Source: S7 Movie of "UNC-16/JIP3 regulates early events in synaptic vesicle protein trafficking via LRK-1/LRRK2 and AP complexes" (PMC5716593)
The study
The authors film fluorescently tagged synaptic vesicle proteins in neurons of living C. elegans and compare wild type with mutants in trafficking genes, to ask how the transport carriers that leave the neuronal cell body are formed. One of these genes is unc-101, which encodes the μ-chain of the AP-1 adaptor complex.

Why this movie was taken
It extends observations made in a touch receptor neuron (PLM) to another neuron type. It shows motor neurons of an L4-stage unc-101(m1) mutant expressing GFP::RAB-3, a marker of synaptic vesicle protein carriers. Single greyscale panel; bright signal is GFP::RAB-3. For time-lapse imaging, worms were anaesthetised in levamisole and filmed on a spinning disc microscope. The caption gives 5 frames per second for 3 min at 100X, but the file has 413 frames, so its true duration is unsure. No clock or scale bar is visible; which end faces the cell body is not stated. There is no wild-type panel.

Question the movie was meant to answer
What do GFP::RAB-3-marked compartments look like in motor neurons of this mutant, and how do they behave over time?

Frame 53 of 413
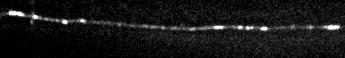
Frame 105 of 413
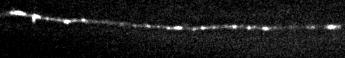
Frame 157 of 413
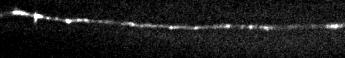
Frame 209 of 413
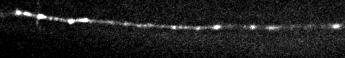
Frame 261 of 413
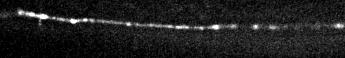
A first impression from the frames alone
Direction, size and speed are linked: bright elongated carriers go slowly toward the junction, small dim carriers go faster away from it. Seen in frames: elongated bodies advance toward the junction (44-96, 105-209, 296-309, 330-398), while small dim puncta run the other way (22-76, 112-136, 365-386), the first about three to four times faster than the elongated body it met. Established: UNC-104/KIF1A and dynein drive opposite directions on axonal microtubules. Inference: if AP-1 loss enlarges only carriers freshly made in the cell body, long carriers should be mostly anterograde and small ones could be return or endosomal traffic. That would make carrier shape a clue to membrane origin. Slow speed could come from drag, too few active motors per membrane, or mixed opposing motors. Polarity is unknown and only one axon is shown.

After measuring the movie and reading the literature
The brightest synaptic cargoes moved slowly one way
In this one mutant worm nerve fibre the four brightest moving cargo packages all crept in one direction and the packages going the other way were dimmer and often faster, but dim packages moved in both directions at mixed speeds, so size does not by itself tell you which way a package goes.

Synaptic vesicle proteins leave the neuronal cell body on membrane carriers, and losing the AP-1 adaptor makes some too long. The first reader proposed that in this motor neuron size, direction and speed go together. The tests that would settle why (axon polarity, a wild-type motor axon, more mutant axons, an origin marker) cannot be run on these movies. Two that could be run went against the full claim: speed does not follow length within either direction, and in the other unc-101 movie small carriers do not oppose large ones.

What stands is narrower. In a drift-corrected kymograph, the four brightest of 21 carriers all go left, at 0.7-1.5 px/frame; three of them are long. Thin streaks run right, the clearest pair at about 4 px/frame. A null-controlled search gives 63 left to 1 right among the brightest third of windows, though these repeat a few bodies.

The rest is mixed. The dimmest third splits 27 left, 37 right. Across carriers, length (p=1.0), signal (p=0.64) and speed (p=0.06) do not differ significantly by direction; dim carriers' speed does not either (p=0.25). One brief rightward track beside a bead fits as long as the big ones, two rightward tracks outshine a leftward branch, and some rightward ones go only 0.7-1.6 px/frame, including the late example quoted. The thin leftward tracks are themselves weak.

In the unc-101 touch neuron (S6) a 20-28 px body and other bright ones also go left slowly, and so do the large bodies in unc-16 (S4). But all 7 of 7 thin tracks measured in S6 go left too, at 0.5-2.9 px/frame. Wild type (S3) has small carriers both ways. So 'large goes one way, slowly' recurs in three mutant axons of mixed genotype and cell type; 'small goes the other way' does not.

Direction is inferred: the paper's kymographs mark left as anterograde and the cell body is at the right in S1 and S2. If S7 follows that layout, the large bodies travel outward, as expected for carriers misformed in the cell body. Nothing identifies the rightward ones as endosomal, and a later paper finds RAB-3 nearly absent from retrograde-biased lysosomal carriers. Overlapping axons and carriers moving together remain possible.

The source paper already reports the long carriers; it pools directions and gives no speeds in what I read. What is left as new is a direction count in one axon with about three long bodies, and the question whether returning carriers in unc-101 are of normal length.

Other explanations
(a) Direction-specific populations: long = newly made, small opposite = return or endosomal traffic (about 12%). For: four brightest of 21 go left; 63 to 1 windows. Against: dim carriers also go left in S7, 7 of 7 in S6; RAB-3 is almost excluded from the retrograde-biased CTNS-1 carriers in PMC11081264. Origin unlabelled.
(b) Chance from few bodies (about 15%): three long bodies share one direction by chance 1 time in 4. Against: same sense in S6 and S4.
(c) Several carriers moving together, or opposite streams in different overlapping axons (about 13% as the main cause). The second body divides and motor axons run in bundles. Not excluded.
(d) Measurement bias contributes whichever is true: fast dim carriers are smeared and lost, and hand-picking may miss them. It cannot make the brightest ones one-way.
(e) Drag, few active motors or mixed opposing motors for the slowness: not separable here.

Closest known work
Nearest, opened: PMC5716593 (source; same mutant, marker, long carriers). Left as new: only the direction and speed sorting, in one axon.
PMC11081264 (opened at passages; same lab, 2024): unc-101 longer carriers, unchanged by syd-2; CTNS-1 carriers mostly retrograde and almost RAB-3-free, longer in apb-3, similar speed range both ways; no direction-by-length analysis of RAB-3 in unc-101 in the passages read.
PMC10527734 (opened at passages; review): elongated or tubular presynaptic precursors after Rab2 loss; tug-of-war as general account.
PMC9718525, PMC5132087, PMC7478246, PMC7873188 (search abstracts only): organelle class and speed, KIF1A cargoes, separate SVP and lysosome transport, SVP pausing; none shows this link in its abstract.

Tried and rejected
First automatic detector discarded: time-permuted data gave about as many hits as real (473 vs 528; more than real in the other three movies). S6 automatic detection failed after frame normalisation (9 real vs 42 null), so S6 was measured on hand-guided tracks. S3 detection barely above null (36 vs 20). Stationary beads have FWHM 1.5-19 px, so 3-5 px lengths are near the resolution limit. One S4 thin track failed to fit. A rightward S7 track beside the big body (1.7 px, signal 86) is doubtful but kept in the counts. Neither pixel size nor true frame rate is known, so speeds stay in px/frame.

